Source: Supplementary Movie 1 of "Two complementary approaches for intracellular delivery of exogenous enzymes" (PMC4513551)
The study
The authors test ways of getting enzymes into cultured cells, including the lipid transfection reagent lipofectamine 3000 (LF3000), and examine what the delivered enzymes do. One of these is BLF1, a bacterial enzyme that acts on the translation initiation factor eIF4A.

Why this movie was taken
It is the reagent-only control, to be compared with a companion movie of cells given LF3000 plus 30 nM BLF1. Mouse neuroblastoma N2a cells in a culture well were treated with LF3000 without BLF1. There is one panel, a greyscale transmitted-light view from a JuLI FL live cell movie analyser; no fluorescent marker is shown. Treatment was normally applied about 6 h after plating. Images were taken every 20 min for 68 h at 37 °C after treatment; the file repeats many frames (about 215 distinct of 501). No clock or scale bar is visible.

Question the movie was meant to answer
How do the number, shape and integrity of N2a cells behave over about three days with the transfection reagent alone?

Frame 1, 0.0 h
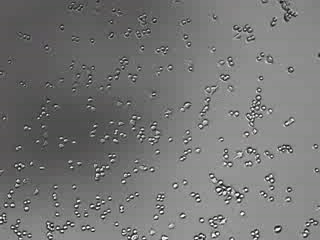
These are mouse N2a neuroblastoma cells, an adherent, dividing, neuron-like line. After plating, such cells normally grip the substrate through integrins, flatten as actin pushes out their edges, sometimes extend short neurites, and divide roughly once a day, rounding up for each mitosis. All of this depends on steady protein synthesis, including eIF4A, the helicase that unwinds mRNA leaders so ribosomes can load. BLF1 disables eIF4A, but these cells received only LF3000, a lipid reagent that carries cargo across membranes and can itself be mildly toxic. The movie therefore asks whether the carrier alone impairs attachment, growth or survival.

At the start the population is sparse and only weakly spread. Most cells are still compact spheres, bright-centred and dark-rimmed because a rounded cell refracts transmitted light strongly, and they sit singly, in pairs or in short chains and clumps with much bare substrate between them. A few have begun to spread: one in the close-up is flattened and angular with a tapering process. Roundness this widespread probably reflects recent plating, about 6 h before treatment if the usual schedule was followed, rather than mass mitosis or death, though a single frame cannot exclude early reagent stress. Renewed spreading and rising numbers would argue for healthy cells.

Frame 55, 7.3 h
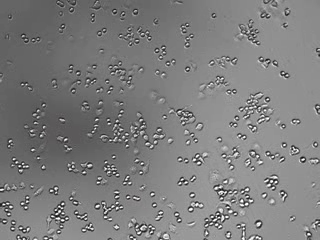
The N2a cells are alive, motile and already multiplying, while still spread only partially. Counted cell bodies rise by roughly 30–40% over 7.3 h, although blur in the first frames may exaggerate this. One lone round cell is a touching pair by 0.7 h and stays paired, as expected after cytokinesis. Division therefore probably feeds the tighter groups now present, together with weak crawling and sticking through cadherins and NCAM.

Some cells do grip the substrate. The angular cell noted earlier extended thin processes toward its neighbours over the first few hours, then by about 5 h had become more compact within its group. Such reversible outgrowth implies working actin and microtubules, with adhesions too weak or short-lived to hold the shape.

Most cells remain round, so recent plating alone now explains this less well; weak adhesion or mild lipid stress may contribute. A minority have become pale, broad and indistinct, including one beside a large clump that persists and turns granular. These may be very flat, living cells or swollen, dying ones losing refractility. There is no mass loss.

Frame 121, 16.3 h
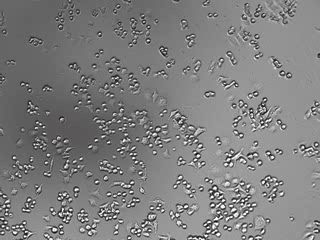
The N2a population is growing and spreading, so LF3000 alone has not blocked attachment or proliferation. Counted cell bodies rise from about 510 to 675 since 7.3 h, and bare gaps between groups are narrowing. One mitosis can be followed. The pale, granular cell beside the large lower clump stays flat until 8.2 h, tapers by 8.6 h, is a compact sphere at 8.8 h, a touching pair at 9.2 h and two flat, pale cells by 9.9 h. Adhesion release, rounding, cytokinesis and respreading thus take under two hours, and its paleness marked a thin, living cell, not a dying one.

Roundness alone does not mean mitosis. A big, dark-rimmed cell beside the clump has tumbled and changed shape since the start, probably barely attached, until it spreads into a broad granular sheet by 14.3 h.

More cells are angular or spindle-shaped. One put out several thin processes by 10–13 h, then by 16 h had become an elongated cell with fewer, stouter arms, probably as microtubules stabilised some processes and others retracted. In the lower clump, cells flattened at about 12–15 h, then many looked round again, so spreading remains reversible, which argues against lasting lipid injury. Some pale cells could still be dying, but losses do not outpace gains.

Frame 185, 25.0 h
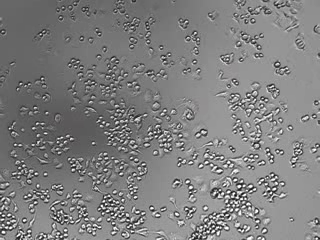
The N2a population keeps expanding under LF3000 alone, and growth is now filling groups from within as well as adding cells between them. Counted cell bodies rise from about 675 to 820 since 16.3 h. The lower clump and the central groups hold more, tightly packed cells, while smaller groups have nearly merged. Division is again supported: beside the central group, one large round cell at 23.5 h is replaced at the same spot by a touching pair at 25 h, as expected after mitotic rounding and cytokinesis.

Another large, dark-rimmed round cell, between the lower clump and the right-hand group, behaves differently. It has stayed a single, mostly rounded cell since about 9 h, elongating only briefly while it shifts among its neighbours. That is far too long for ordinary mitosis, so it is probably weakly attached and not dividing.

Adhesion elsewhere is becoming more durable. The branched cell above the lower clump narrows into a spindle by about 19 h, then broadens while staying stretched among its neighbours, probably held by stable end adhesions. Most cells remain round, and a few pale or dark, granular ones may be dying, but gains clearly exceed losses.

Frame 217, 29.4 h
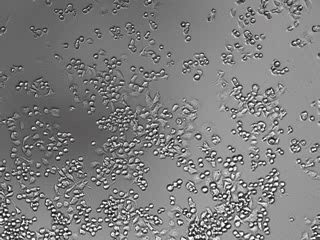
The N2a population is still growing, with flattened cells rounding up to divide. The stretched cell above the lower clump kept its long process until 27.9 h. By 28.3 h it was a large sphere, stayed single for about an hour, and by 29.4 h a touching pair lay there. This fits mitosis: adhesions disassemble, cortical actomyosin rounds the cell, then cytokinesis splits it. Its anchorage was therefore less lasting than I suggested at 25 h. Beside the central group, a broad-skirted cell likewise compacted by about 26.5 h. A star-shaped cell next to it rounded by 27.6 h, so the two spheres lying there at 27.9 h are separate cells rounding in turn, not one divided cell. Smaller bodies replace them by 28.3–28.6 h and flat cells afterwards, as expected if both divided.

Pale, rounded cells above that group gave way to angular, pointed ones by 29.4 h, so some pale cells were probably spreading, not dying. The lower clump also gains flattened members. A few granular cells may still be dying, but LF3000 alone is causing no population loss.

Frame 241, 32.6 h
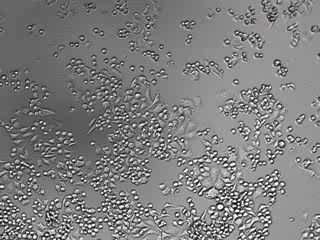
The N2a cells are now gripping the substrate more strongly, and some spread into very flat sheets while others become spindles. The pair seen at 29.4 h above the lower clump separates by 29.9 h and flattens into two pale cells from 30.3 h, a strong sign that the rounding was mitosis and that both daughters re-formed adhesions. In the clump itself, flattened cells broaden into adjoining polygons with visible dark internal spots, probably nucleoli. On the left, a pale oval cell becomes a tapered spindle by 31.6–32.1 h, again showing that paleness can mean spreading rather than death. Another spindle now reaches from the central group into bare space. Integrin adhesion, actin-driven edge extension and accumulated matrix probably contribute.

Near the flat cells, two unusually large round cells persist until about 31 h. A broad, granular cell then appears beside them, and the large round profiles are gone from that spot by 31.6 h. One may have flattened as a polyploid giant, or swelled and blebbed while dying; persistence would favour the first. Groups continue to fill in, so any such loss under LF3000 alone remains local.

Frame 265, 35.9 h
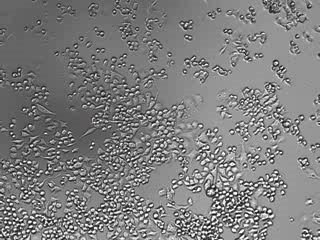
The N2a population is still expanding under LF3000 alone, and crowding is turning separate groups into a nearly continuous layer. Cells now bridge much of the gap between the central group and the lower clump, and the lower-left region is more densely filled. Division and short-range crawling probably both contribute. In the lower clump, the flat sheets give way to brighter, narrower, tightly apposed cells by about 34.8 h, probably as neighbours move in and flat cells contract or round up, so strong spreading again proves reversible. Just above, a pale flat cell keeps a long, thin process from about 33.7 h, suggesting a stable, microtubule-supported extension.

The broad granular cell stays firmly spread until 33.7 h, so it was probably a living giant rather than a dying one. It is then a dark-rimmed sphere by 34.0 h. Rounding within about 20 min fits the sudden adhesion loss of mitotic entry better than slow shrinkage. It is still a single, increasingly mottled sphere at 35.9 h, however, so mitosis may be delayed, and early death is not excluded. The large bright cell below it is no longer distinct by 34.8 h, its fate hidden by crowding.

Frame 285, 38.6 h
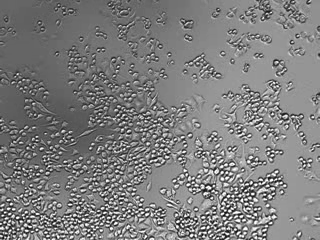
The large dark-rimmed N2a cell in the lower clump now seems to have divided rather than simply died. It stays a single, mottled sphere until about 37.8 h, nearly four hours after it rounded, is an irregular lobed mass by 38.1 h, and two round cells are stacked at its site by 38.5 h, with smaller bodies around them. This favours a delayed mitosis of an oversized cell, possibly into more than two daughters. N2a cells are already near-tetraploid (PMC11593031), so extra genome copies and centrosomes are a plausible cause, though nothing here reports DNA. Apoptotic fragmentation or neighbours moving in remains possible; respreading of these bodies would support division.

Elsewhere the cells keep remodelling their adhesions. The pale flat cell above the clump holds its long process throughout, supporting a stable cytoskeletal core, while a cell at the edge of the right-hand group becomes broad and branched from about 37.7 h. Slender cells in the clump still stretch between their neighbours at 38.6 h, so some anchorage survives the crowding. The lower-left layer looks denser, so growth continues under LF3000 alone, with no widespread detachment.

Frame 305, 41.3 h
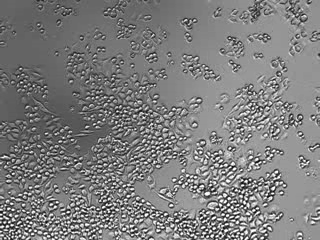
The N2a cells continue to cycle between spreading and division under LF3000 alone. At the right edge of the central group, a broad, flat cell stays spread until about 40.0 h, a large round cell occupies its site at 40.4 h, and a touching pair lies there by 41.3 h. This fits adhesion release, cortical rounding and cytokinesis within roughly an hour.

Process stability is limited too: the pale cell above the lower clump shortens its long process after 40.4 h and is a compact, granular patch by 41.3 h, probably through microtubule loss and actomyosin contraction. It may be preparing to divide or beginning to die. In the lower clump, another pale, flat cell draws in to a large, bright oval. Crowding hides the fate of the presumed daughters seen at 38.6 h, so their respreading remains unconfirmed.

In the right-hand group, by contrast, more cells flatten and elongate, and the branched edge cell gives way to slender spindles. The dense layer persists without widespread loss.

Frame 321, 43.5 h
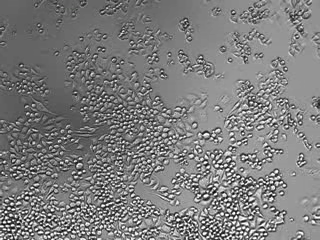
The N2a cells above the lower clump have completed the rounding step of division, which largely settles whether the pale, granular patch at 41.3 h was dying. Two pale, flat cells sit there until 41.8 h. The first is a large sphere by 42.0 h and a stack of smaller cells by 42.8 h. The second rounds by 42.4 h, stays single at 43.1 h and gives way to smaller cells by 43.5 h. Each takes about an hour from rounding to splitting, as expected when adhesions disassemble, the cortex stiffens and cytokinesis follows, although neighbours crowd the final step.

The touching pair at the right edge of the central group flattens from about 42.4 h into pale, angular cells, supporting division into viable daughters that re-form adhesions. Not every large sphere divides promptly: one that rounded by 42.0 h beside a small cluster is still single at 43.5 h, perhaps delayed or polyploid. Growth under LF3000 alone continues without widespread loss.

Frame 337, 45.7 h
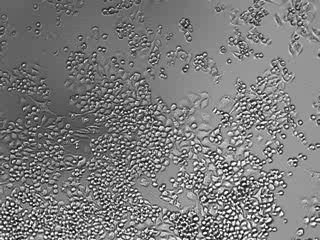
The N2a population is still dividing, and one of its oversized cells completes the process while another does not. The large sphere beside the small cluster, which I thought might be delayed, gives way to smaller cells by 43.9 h, about two hours after rounding, so it was slow rather than arrested. By contrast, a large, dark-rimmed sphere in the lower clump is still single at 45.3 h and only looks dimmer and mottled by 45.6 h. A bright round cell has held this spot since about 40 h, so if it is one cell, more than five hours of roundness is too long for ordinary mitosis. It may be loosely attached and not dividing, arrested in mitosis, or slowly dying; crowding hides which.

Between the central, right-hand and lower groups, more cells flatten into pale polygons, narrowing the gap. The cluster beside the first sphere also becomes angular and tapered by 45.7 h, consistent with renewed integrin adhesion and actin-driven spreading. A star-shaped cell in the lower clump holds its arms throughout, so some anchorage persists while neighbours round up. LF3000 alone is still causing no widespread detachment.

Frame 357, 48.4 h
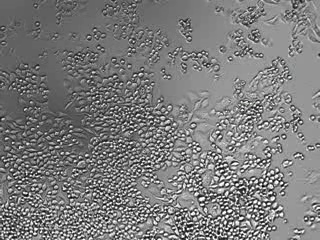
The N2a layer is still filling in under LF3000 alone, while a few very large cells hold a flat state among their smaller neighbours. In the lower clump, a broad, granular oval cell, visible since about 43 h, stays spread through 48.4 h. Beside it, a pale cell with a bright centre broadens by 46.6 h into a very thin sheet and also persists, and a third pale patch with a small ring inside lies just below. Hours of firm spreading without shrinkage or blebbing argue against these being dying cells. They are probably oversized cells with extra genome copies, anchored by extensive integrin adhesions. On the left, another oversized cell, round from about 43.2 to 44.9 h, is spread again by 46.2 h as what looks like one broad cell. It may have left mitosis without completing cytokinesis, although a daughter hidden by neighbours is possible.

Other anchorage is being lost: the long process beside the second giant is gone by about 46.6 h, and the star-shaped cell is no longer recognisable by about 47.5 h, retracted or hidden by crowding. On the left, tapered cells increasingly bridge the lower-left layer and the central group, while two upper groups link into a chain, probably through crawling, division and cell–cell adhesion. No widespread detachment accompanies this remodelling.

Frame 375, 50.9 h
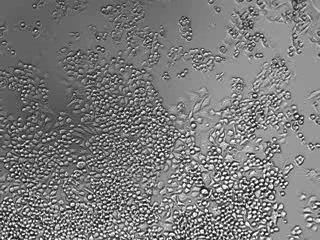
The N2a cells keep swapping between flat and rounded states as the layer fills, and not all of the presumed giants are stable. The granular oval cell in the lower clump stays spread but looks narrower by 50.9 h, probably squeezed by its neighbours. The pale cell with a bright centre loses its outline after 49.2 h, and several smaller pale cells lie there by 50.5–50.9 h. It may have divided or been overrun by migrating cells, so I overstated the stability of this group at 48.4 h.

At the granular cell's lower edge, a large sphere stands out until 49.4 h, dims at 49.6–50.0 h, and is bright and dark-rimmed again by 50.3–50.9 h. A sphere of this kind has held almost the same place since about 46 h, so this is probably one persistently rounded cell whose contrast changes as it shifts against its neighbours, rather than one mitosis following another. Slender processes nearby are also gone by 50.5 h, while a pale star-shaped cell takes form higher up by 50.0 h, so adhesion is being rebuilt elsewhere. Cells in the upper chain and left-hand group also look flatter. LF3000 alone still causes no widespread detachment.

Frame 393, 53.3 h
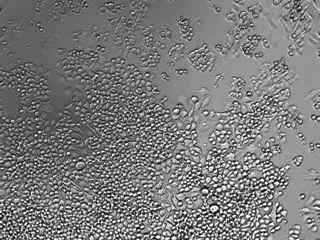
Two of the presumed giants in the lower N2a clump are giving up their flat state and rounding as if to divide, so at least one probably still cycles. The granular oval cell, spread for about eight hours, draws in by about 51.3 h, becomes a bright, then dark-rimmed sphere by 52.1 h, and gives way to smaller cells by 52.9 h, a normal pace for mitosis. The pale patch below it contracts from about 52.1 h into a large sphere by 52.5 h and is still undivided at 53.3 h. Loss of adhesions and cortical actomyosin tension probably drive both changes. The sphere between them remains single for a further three hours after 50.3 h, and has probably been round since about 46 h. That is longer than even a slow mitosis would usually last, so it may be loosely attached and not dividing, arrested, or dying slowly.

In the upper chain, one cluster becomes a tight, angular island with straight edges, suggesting stronger cell–cell adhesion under tension between anchored corners. The layer stays dense under LF3000 alone.

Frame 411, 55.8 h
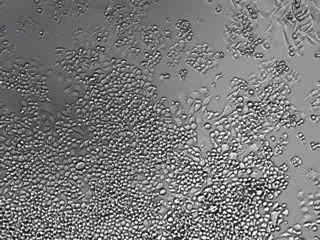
The N2a cells at the edge of the gap give a clear sign that some large cells divide into more than two. Above the gap, a flat cell rounds by 53.3 h, is a single sphere at 53.7 h, a cluster of three or four lobes at 54.1–54.4 h, and several flat, angular cells by 55.1–55.8 h. A second round cell nearby becomes a dumbbell at 54.1 h and two cells by 54.8 h. The first sequence suggests a multipolar spindle, and in both the products survive long enough to re-form adhesions.

The big spheres of the lower clump do not follow this course. The dark-rimmed one shifts slightly sideways at 54.4–54.8 h as a crescent-shaped cell appears against it, but stays a single bright sphere through 55.8 h, more than five hours in all. The one below turns irregular in outline yet is also still single after more than three hours. Neither shows cytokinesis, so prolonged arrest, weak attachment or slow death are all possible.

Along the gap beside the central group, a row of compact cells flattens from about 54.5 h into long, tapered spindles by 55.8 h, consistent with renewed actin-driven spreading. The angular island in the upper chain becomes broader and scalloped by about 55 h as its cells flatten, so the tension I inferred at 53.3 h was at most transient.

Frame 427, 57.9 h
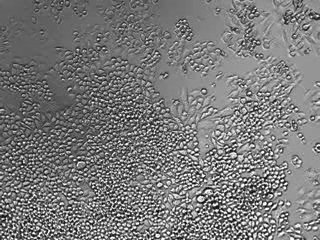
The N2a cells are closing the gap beside the central group with flattened cells, and one of these appears to come from a division. A round cell standing in the gap is single until 56.4 h and looks paired at 56.8 h. A pale, flat cell lies there by 57.3 h, and a broad sheet spans the gap by 57.9 h, consistent with daughters quickly rebuilding integrin adhesions and pushing out actin-driven edges. Above it, the spindles noted earlier fan farther into bare space.

Just across the gap, two pale, flat cells round up in turn. One is a bright sphere at 56.4–57.1 h and is replaced by smaller cells soon after; its neighbour rounds by 57.3 h and is no longer distinct there by 57.9 h. Mitosis fits this timing, though crowding hides the daughters. In the lower clump, by contrast, the two big spheres are still undivided: one has now been round for more than seven hours, the other, mottled and uneven, for about five. They look arrested, barely attached or slowly dying rather than simply late.

Where cells are sparse, far from the dense layer, long spindles keep their shape although single processes shift. LF3000 alone still causes no widespread detachment.

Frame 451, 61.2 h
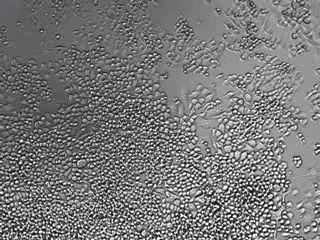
The N2a cells continue to round up, leave the rounded state and spread again under LF3000 alone, but the lower clump's biggest spheres keep their own slow pace. The mottled one is gone by 58.2 h. Two large neighbouring spheres are present at 58.5 h. The lower one loses its bright, dark-rimmed form by 59.0 h after about eight hours of roundness, far beyond an ordinary mitosis, so late division, flattening and death all remain possible. The upper one formed from a crescent-shaped cell that rounded by about 58.2 h. A large, dark-rimmed sphere at its site stays distinct until 60.7–60.9 h with mottled contents, then disappears among smaller cells by 61.2 h. Delayed cytokinesis is plausible for this one, but the mottling leaves vacuolation or early death possible.

In the gap, a lone round cell is replaced by a small stack by 59.0 h, consistent with division or arriving neighbours. Beside it, pale cells broaden into polygons by 59.6 h and hold, suggesting firmer integrin adhesion. The angular island in the upper chain loosens into separate, tapered cells by 61.2 h, so its cell–cell cohesion is weakening as cells crawl outward. The dense layer shows no widespread detachment.

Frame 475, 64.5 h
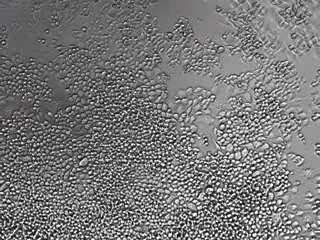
The N2a cells around the gap beside the central group are splitting into two behaviours, so the firmer adhesion I inferred at 61.2 h was temporary for some and lasting for others. The pale polygons on the upper part of the gap's far edge draw in from about 62.3 h and give way to smaller, compact cells by 63.4 h, probably through rounding, division and inward crowding. One of them becomes a large, dark-rimmed sphere by 63.2 h and is still single at 64.5 h, a likely mitotic cell. A row of larger pale cells farther down the same edge stays broad throughout, holding its place against the dense clump. The fan of spindles also shortens into compact cells, while one slender cell on the margin keeps its long arc and a very flat cell stays in the gap, so anchorage persists locally.

At the right, an isolated tight cluster flattens from about 62.8 h, showing that spreading still works where space is free. The loosened upper island refills with close-packed cells, so its loss of cohesion was reversible. Under LF3000 alone, the dense layer shows no widespread detachment.

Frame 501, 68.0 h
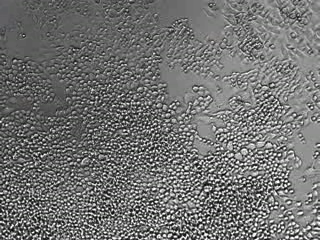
The N2a cells are bridging the gap beside the central group, while anchorage at its margin turns over again. The small stack in the gap spreads into a short row by 66.2 h, reaches toward both sides by 66.8 h and forms a beaded chain across by 67.5–68.0 h. Division and recruitment from the edges probably both add cells, with cadherin-type contacts holding them in line. Above the chain, the very flat cell gains a distinct, curved edge and a long process, suggesting actin-driven spreading. The slender cell's long arc shortens by 66.2 h and is gone by 66.8 h, so its anchorage was less durable than I implied at 64.5 h.

The large sphere nearby is no longer distinct by 66.2 h, probably after division. Pale, angular cells below the gap become rounder by 66.2 h and stay so, perhaps compressed or slow to divide.

Over 68 h, LF3000 alone has allowed sparse, rounded cells to build a dense, still-remodelling layer, without widespread detachment. Occasional deaths cannot be excluded.

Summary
N2a cells grow by alternating two states: flattened, anchored by integrin-type adhesions and actin-driven edges, and rounded, as adhesions are released for mitosis. With LF3000 alone, the population began sparse and mostly round at 0 h, was already multiplying by 7 h with only partial, reversible spreading, and became steadily denser. Some cells became spindles, branched cells or, by 32.6 h, broad flat sheets. Several divisions could be followed, each from a flat cell through a sphere and a pair to respread daughters within about one to three hours (8.2–9.9 h, 27.9–30.3 h, 39.8–43 h). One large cell gave three or four lobes at 54.1 h that flattened by 55.8 h. Roundness alone was not a sign of mitosis: some large cells stayed round for many hours without dividing. Growth and short-range crawling joined separate groups by 35.9–43.5 h, and by 55.8 h much of the lower field was a tightly packed layer. Individual processes and flat shapes rarely lasted. By 68.0 h, the layer covered most of the field, with remaining gaps being bridged and sparser, flatter cells persisting away from it. No widespread detachment was seen. The molecular steps are inferred from cell shape.

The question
The movie answers clearly for number, well for shape, and only partly for integrity. Counted cell bodies rise from about 360 at the start to 820 at 25 h, 1,320 at 41 h and 2,000 at 68 h. That is five- to sixfold, a doubling about every 21 h in the first day and 27 h on average; crowding makes the late counts, and so the apparent slowing, uncertain. In the companion movie, taken by file order to be LF3000 plus BLF1, the same count climbs only from about 260 to 315 early on and ends near 250, so the carrier alone does not account for that failure to grow. Shape goes from mostly isolated spheres to a mixture of round, angular, spindle and flat cells (32.6 h), then to a mainly compact, crowded layer (68.0 h), with spread cells where space remains. Most cells keep distinct, smooth outlines, without population-wide blebbing, lysis or detachment. Occasional deaths remain possible, because there is no viability marker and crowding hides individual fates. Without untreated cells, mild slowing by LF3000 cannot be excluded.

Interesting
1. Oversized round cells fall into two kinds. Some split after one to four hours (42.0–43.9 h, 34.0–38.5 h), one into three or four lobes. Others persist: one in the lower clump stays a single sphere from 50.3 to 58.5 h, and one beside the right-hand group for most of about 9–40 h. The first kind may be slow or multipolar mitoses; N2a cells are already near-tetraploid (PMC11593031), and lipid-induced fusion could add more. The second may be weakly attached, arrested or dying. Persistence is fairly certain, though the longest case was followed by eye; ploidy and cause are guesses. Test with a histone reporter, tubulin imaging, a death dye and DNA content, with and without LF3000.

2. One large cell in the left-hand layer can be followed in place from 36 to 68 h. It is flat until 42.8 h, a sphere at 43.2–44.9 h, and spread again by 46.2 h as apparently one cell that does not visibly divide afterwards. Mitotic slippage or failed cytokinesis would explain this, but a small daughter hidden by neighbours is possible; moderate confidence. A membrane and histone reporter, then EdU, would decide.

3. Cells far from the dense layer are elongated at 55.8 h, while the lower layer is compact. Crowding may limit spreading, or free space may permit neurite-like growth. The contrast is fairly certain, the cause is not. Plate at graded densities, stain βIII-tubulin and block integrin or cadherin.

